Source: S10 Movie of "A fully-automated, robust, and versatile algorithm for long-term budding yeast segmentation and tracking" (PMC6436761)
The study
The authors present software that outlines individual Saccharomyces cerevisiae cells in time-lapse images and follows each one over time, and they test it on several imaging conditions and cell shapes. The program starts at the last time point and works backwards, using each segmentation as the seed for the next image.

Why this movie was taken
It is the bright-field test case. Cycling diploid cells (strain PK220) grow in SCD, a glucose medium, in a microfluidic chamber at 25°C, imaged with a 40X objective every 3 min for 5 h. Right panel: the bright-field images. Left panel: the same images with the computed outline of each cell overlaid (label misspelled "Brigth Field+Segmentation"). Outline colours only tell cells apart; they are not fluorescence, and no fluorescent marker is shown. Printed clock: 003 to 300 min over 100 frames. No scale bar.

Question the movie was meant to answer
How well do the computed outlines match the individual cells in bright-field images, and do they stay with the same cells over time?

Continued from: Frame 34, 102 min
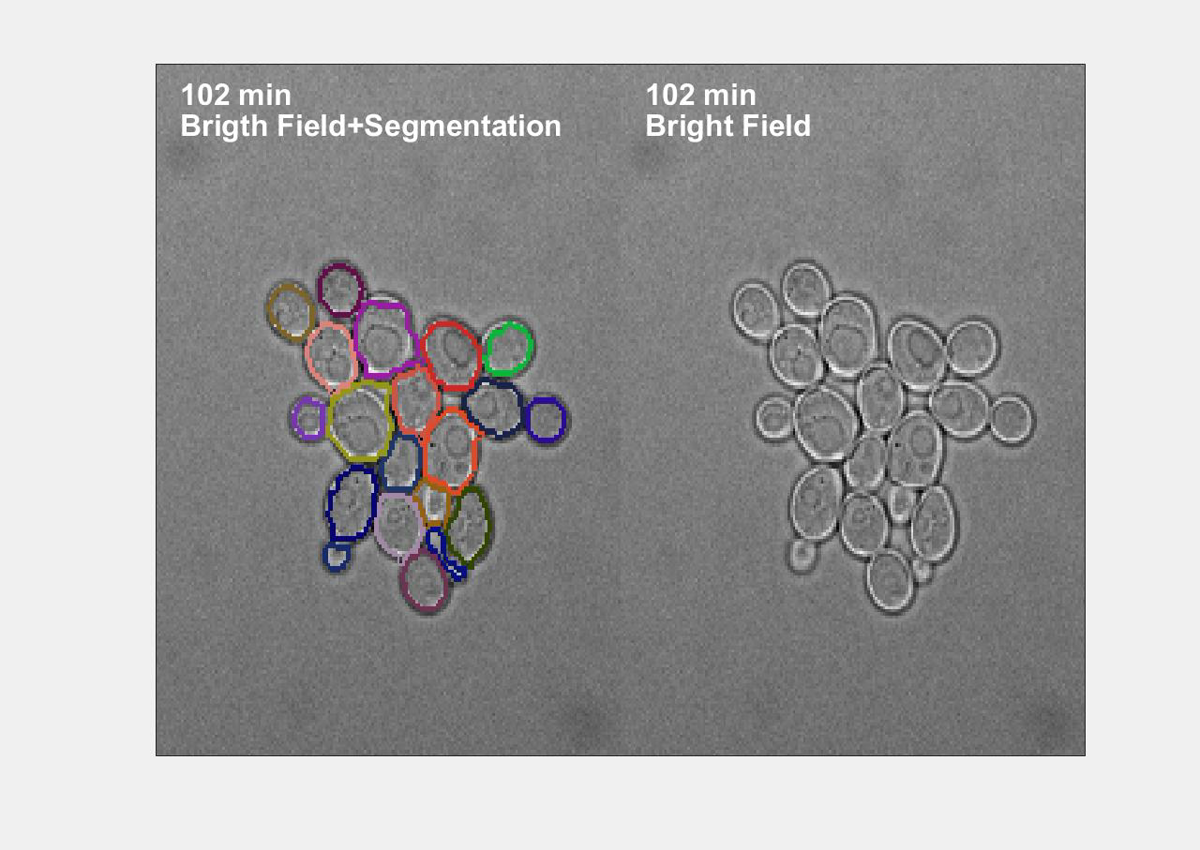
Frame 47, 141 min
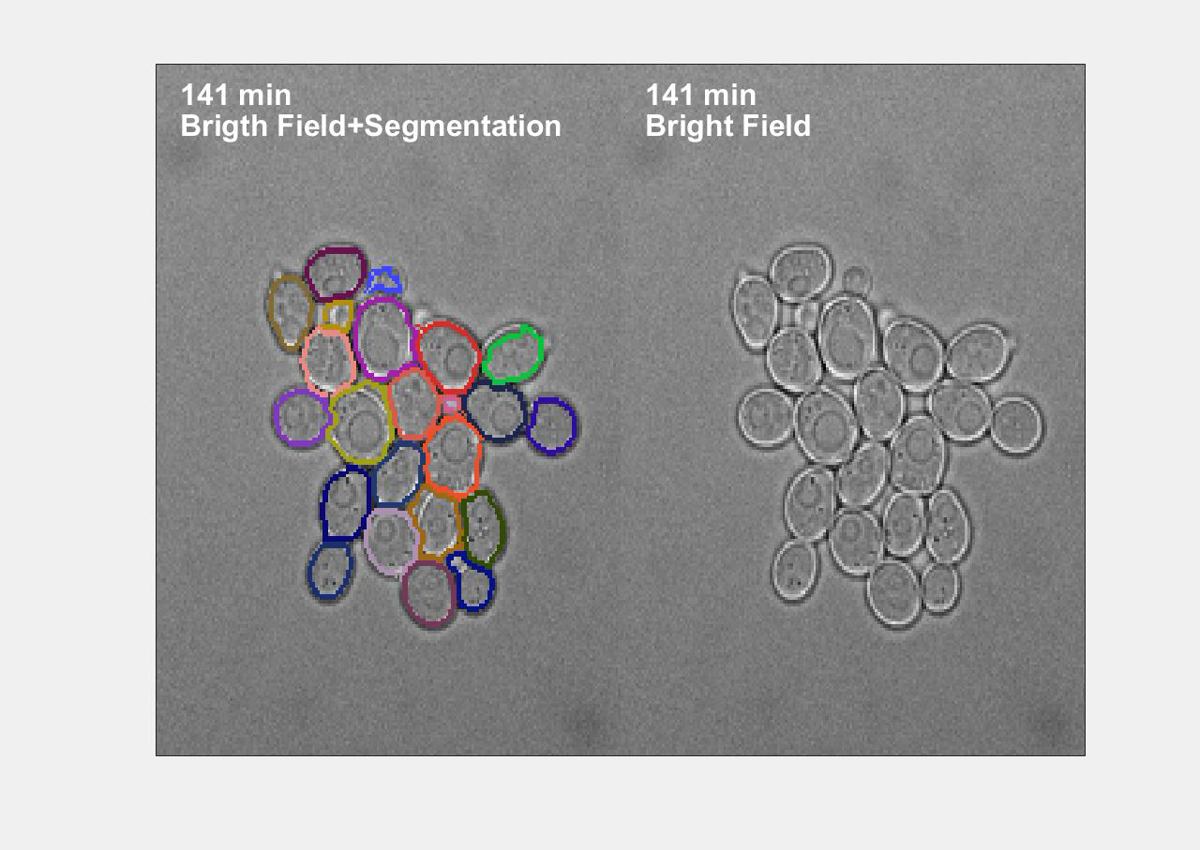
The colony is moving into its next round of division as the second-wave buds fill. The left cell's bud and the lower-left cell's bud have become large cells, the lower-right bump is now an obvious oval bud, and the two interior bodies approach their neighbours' size.

The top mother starts a new bud by about 126 min beside her first, and the upper-right mother follows by about 135 min. Both rebud roughly 105 to 110 min after their previous emergence. Because a new bud normally requires mitotic exit and a return through G1, their first buds are probably separate daughters, although septation is not visible. In the upper-left cleft a bright spot appears by about 123 min and becomes a small rounded body, perhaps the upper-left mother's second bud. Faint bumps by 138 to 141 min at the outer tips of the upper-left and upper-right daughters suggest that they too are passing Start. If so, the daughter delay is short; distal first buds are the rule for diploid daughters (PMC3577668).

The top mother's new bud is outlined by 132 min, raggedly, but the other outer bumps are missed. A new outline between the central cells still encloses an even, wall-less gap.

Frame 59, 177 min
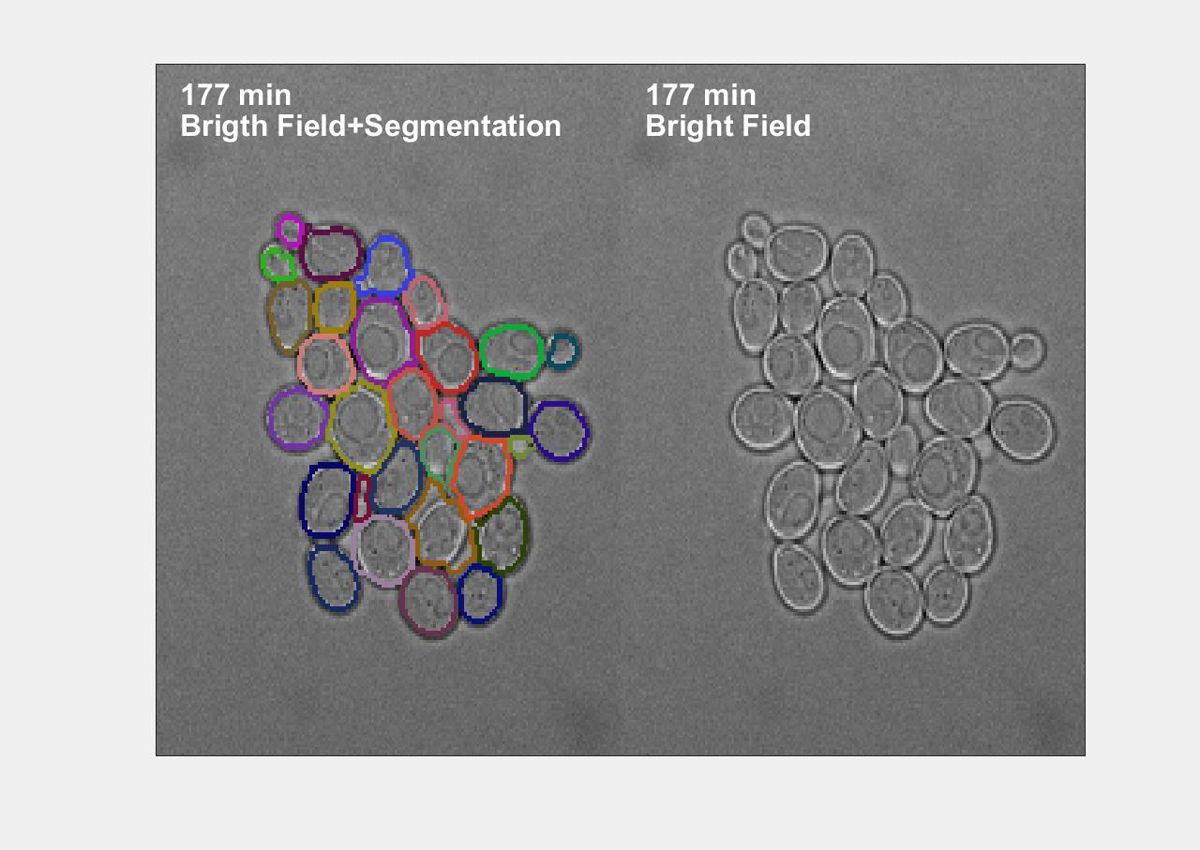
The colony is now dividing through both generations, as mothers fill their second buds while their first daughters begin to bud. The faint tips on the upper-left and upper-right daughters persist and enlarge into round buds, confirming that both passed Start. The top daughter joins them by about 153 to 156 min with a bud on her left shoulder, nearly 30 min after her mother rebudded. That lag fits the daughter's usual longer G1, which in other work reflects both small size and daughter-specific Ace2 and Ash1 control of CLN3 (PMC2756959); none of these is visible here.

The second buds of the top and upper-right mothers lengthen quickly, and the body in the upper-left cleft becomes a clear oval cell. From about 156 min another walled body grows between the central cells, pushing them apart; its mother is hidden. A new bump by about 165 to 168 min beneath the right-hand mother is also of uncertain parentage. The lower-left cell's daughter tips round by roughly 20° between 168 and 171 min.

Outlines improve as the buds grow, and the lower-right bud loses its false cleft extension. The older central outline still holds only a gap, while the new sliver on the left has a brighter patch at its lower end that could be a bud.

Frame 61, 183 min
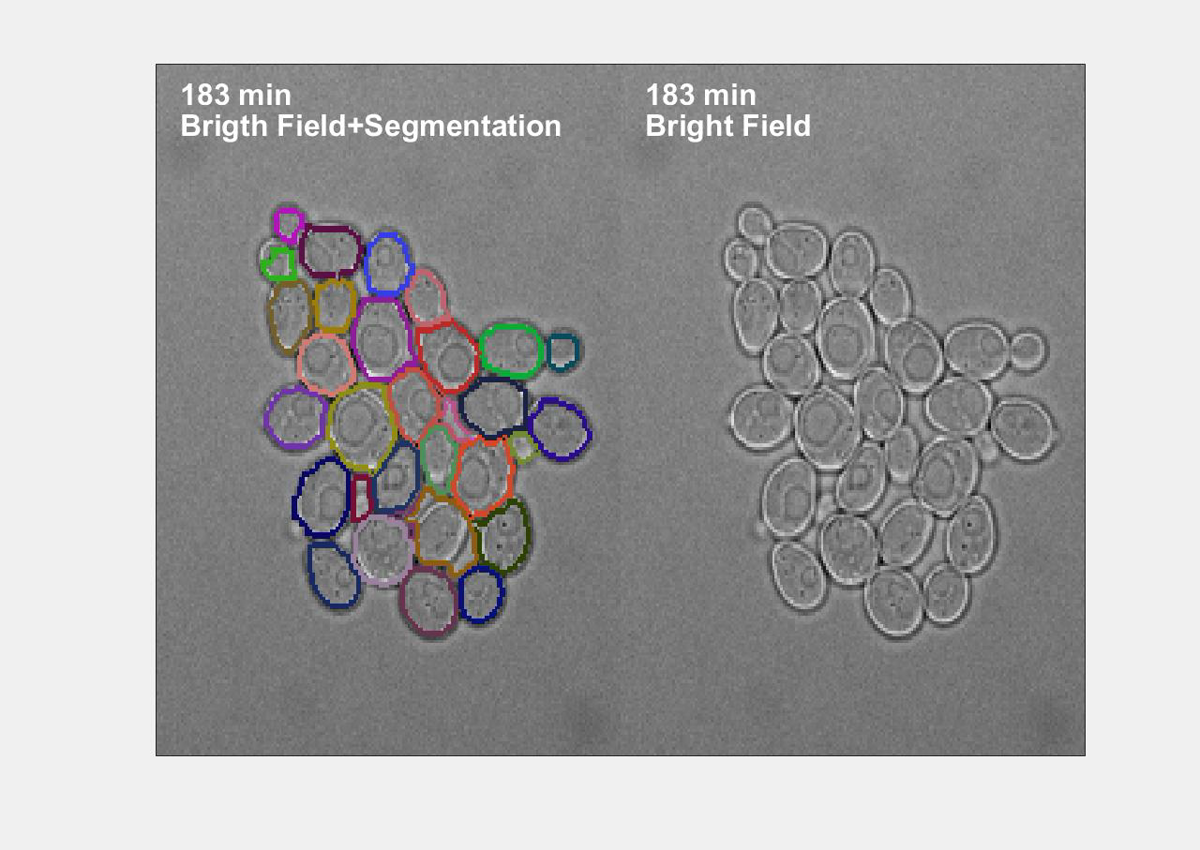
Another daughter now passes Start. The right-hand cell's first bud, which emerged around 39 to 42 min, grows a small pointed bump at its outward tip, barely visible at 180 min and clearer by 183 min. This bump lies opposite the side facing its mother, as expected for a diploid daughter's first, distal bud. Budding also shows the daughter had become independent before now, though septation was never visible. The uncertain bump beneath the right-hand mother persists and is larger. If she made it, she rebudded about 15 min before her daughter.

The lower-left cell is probably rebudding too. A faint swelling appears on its outer flank at 180 min and is brighter at 183 min, near its previous bud and about 96 min after that one emerged. At the inner side of the same cell, the bright patch in the left sliver now looks like a small body, probably another interior bud.

Neither new outer bump has its own outline, although the lower-left cell's outline bulges toward the swelling. The outlines of the upper-left daughters' buds turn angular and cut into one of them, while the buds themselves do not shrink.

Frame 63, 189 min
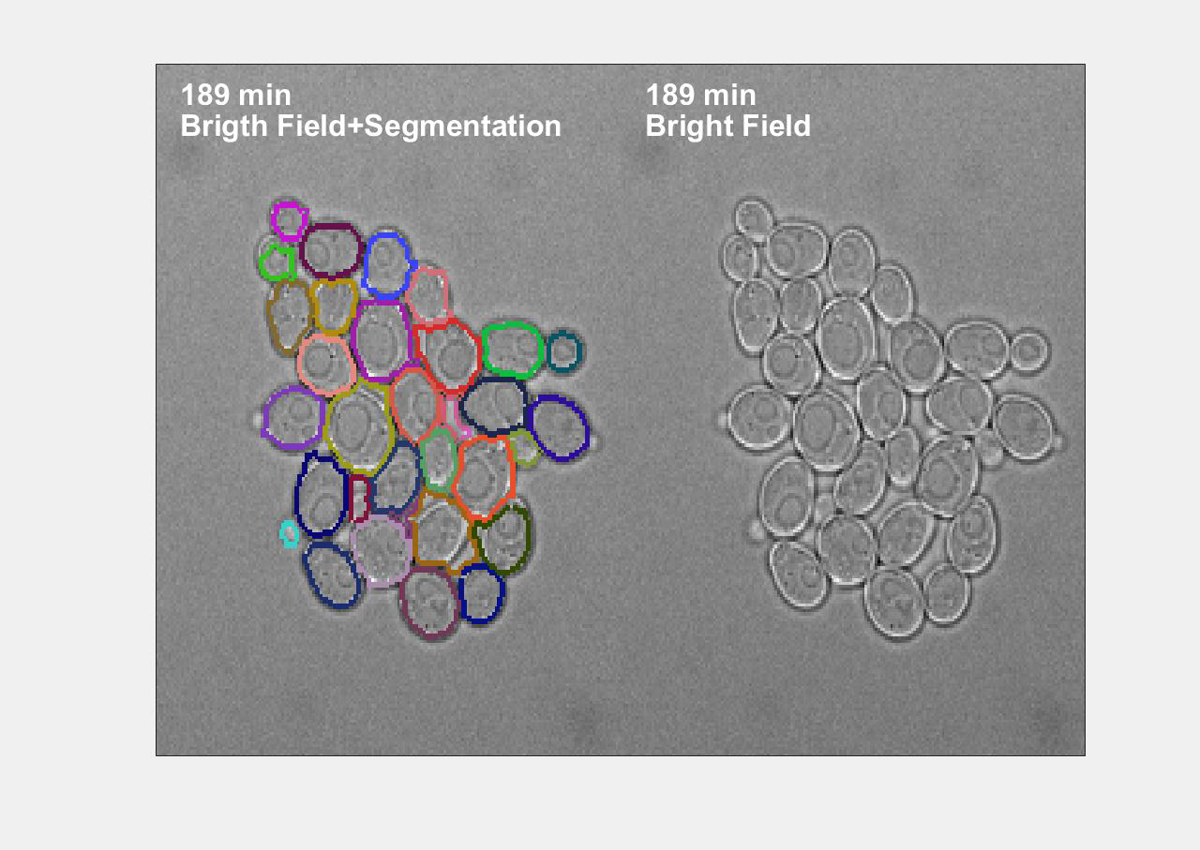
The wave of rebudding continues as two sites at the colony's left edge become convincing buds. The swelling on the lower-left cell's outer flank persists at 186 min and is more distinct by 189 min, so this cell has probably rebudded about 96 min after its previous bud emerged. It sits close to the earlier bud, which leaves a small chance that the daughter made it.

Just above, the left cell's daughter, which emerged by about 72 min, pushes out a bump at her outward pole, visible at 186 min and clearer at 189 min. This again fits a virgin diploid's distal bud and implies she has passed Start. Her mother shows no new bud, although she would usually rebud first; one could be hidden in the crowded interior.

The right-hand daughter's tip bump also persists, supporting real emergence. At 189 min a compact bright spot appears in the central gap, much as other buds began. The lower-left bud gains an outline at 186 min, about 6 min after it was first seen, whereas both daughters' bumps remain missed.

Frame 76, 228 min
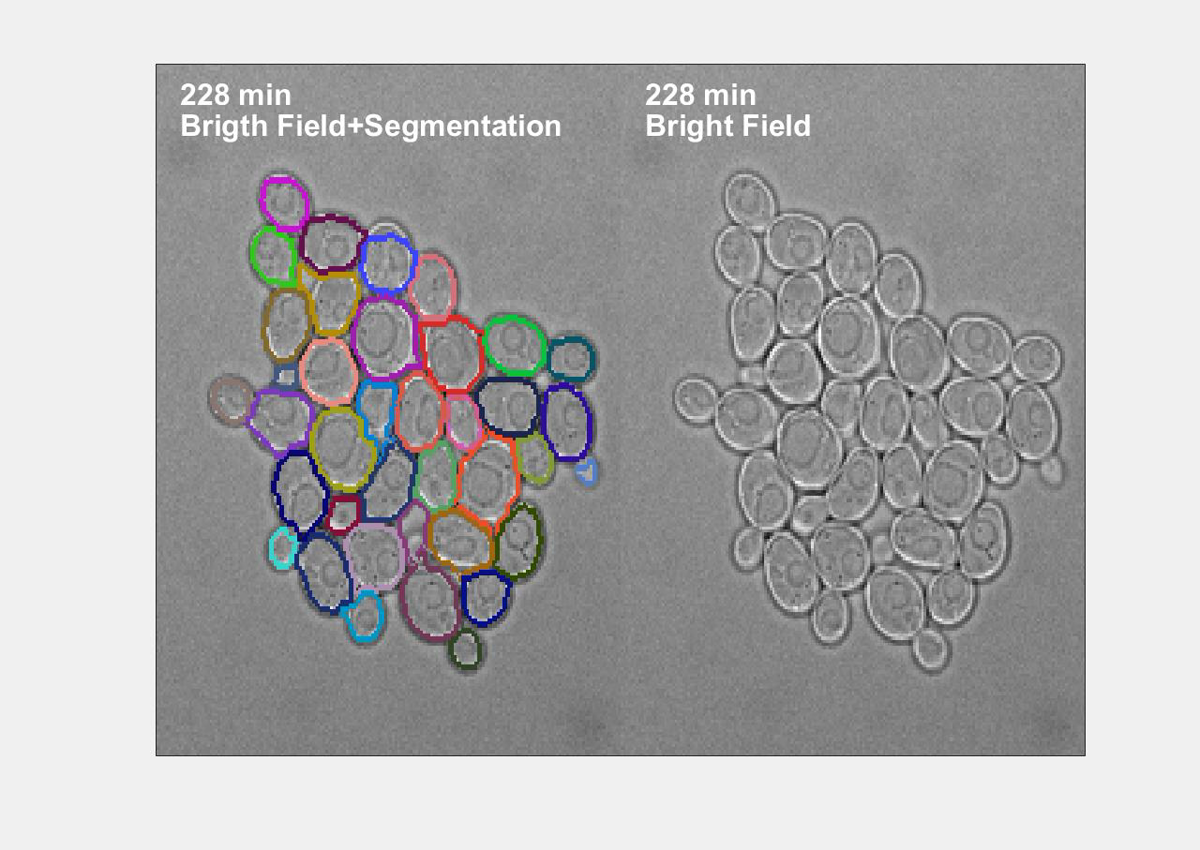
The colony keeps dividing at its edge and in its crowded interior. The left cell's daughter feeds her bud fast, so the faint 186 min bump is a large round body by 228 min. The right-hand daughter's bud, seen slightly earlier, is still small, pointed and without a clear rim; it may grow more slowly or lie out of focus. Two lower buds appear at about 198 to 201 min. One emerges where the bottom cell meets the lower-left cell's daughter; its narrow end points to the bottom cell, the likelier mother. The bottom oval cell probably makes the other.

The spot that arose in the central gap at 189 min grows into a walled body, so that outline had enclosed an empty gap for about an hour before the bud. The left sliver's body also gains a wall. By 192 min another bud starts between the left, top and central cells and fills out, pushing neighbours apart. Bright spots above the left daughter and in a lower cleft could be buds too, but need to grow.

The right-hand daughter's bud is outlined only by 207 min, over 20 min late. From about 213 min the top mother's second bud has its cap cut off by its outline.

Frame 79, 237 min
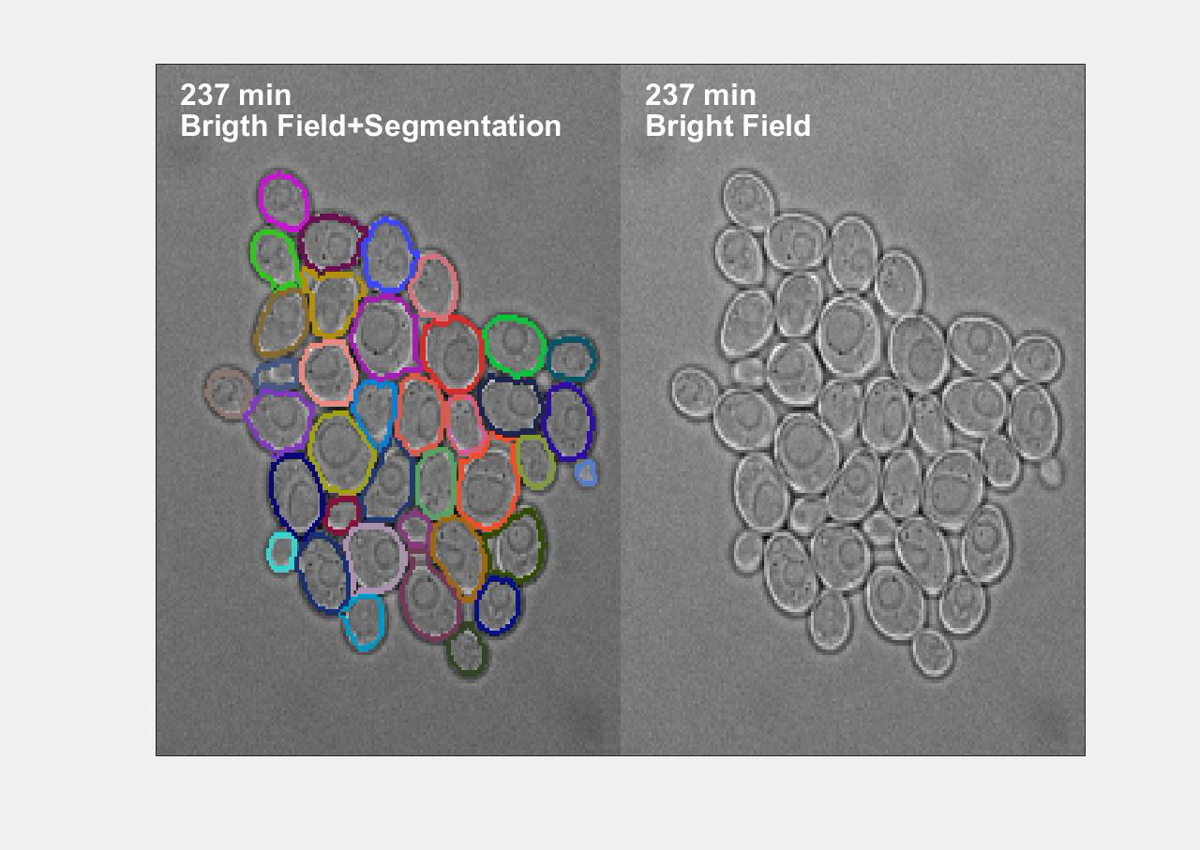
The colony is now rearranging mechanically as growth in its packed interior pushes cells past one another. The oval cell in the lower right had already been turning slowly, from lying crosswise at about 213 min, and now swings on to a steep tilt: its long axis turns through about 30° from 228 to 237 min, with a clear step between 234 and 237 min, and the cell below it is displaced outward. Bud filling is too slow to reshape a cell this quickly, so this is probably rotation under stored compression, perhaps released when a neighbour slipped or a mother-daughter septum gave way; the frames cannot separate these.

The two uncertain bright spots now look more like buds. The one in the lower cleft has become a rounder body with its own rim and shifts upward as its neighbours move. The one above the left daughter enlarges while the upper-left daughter beside it tilts away. Their mothers remain hidden. The outer buds change little, and no new bud clearly emerges.

The outline of the top mother's second bud recovers its cap by 234 min, and another follows the rotating cell, but the one above the left daughter spreads into the surrounding gap.

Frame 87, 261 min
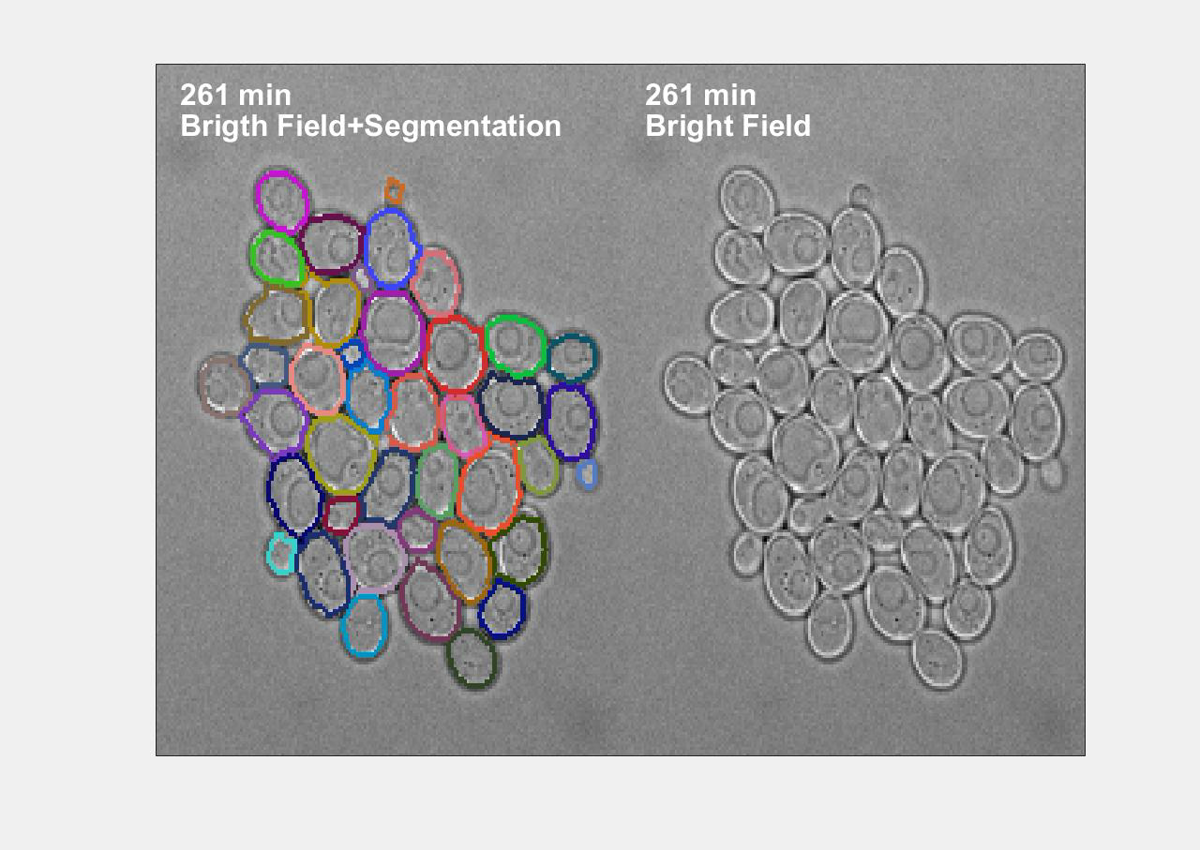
The colony starts another round of budding while its interior keeps shifting under growth pressure. The cell above the top mother, her second daughter, pushes a bud from her outward tip: a dark dot at 246 to 249 min, clearly rounded by 261 min. She herself emerged at about 126 min, so this is probably her first bud, some 120 min later. That is close to the delays of the earlier daughters, about 115 to 140 min, and again sits at the outward, distal end.

The body above the left daughter becomes a walled oval with internal granules, confirming a bud. As it fills, the upper-left daughter above it turns nearly crosswise, through about 70° between 228 and 258 min. The turn is spread over the whole half hour without one dominant jump, so here steady pushing by the growing bud may be enough. The lower-cleft body and bottom bud also enlarge, whereas the right-hand daughter's pointed bud barely grows.

The new top bud is outlined at 261 min, about 12 to 15 min late. Two small outlines now mark clefts beside the top mother, each holding a bright spot; she is due to rebud, but gaps remain possible.

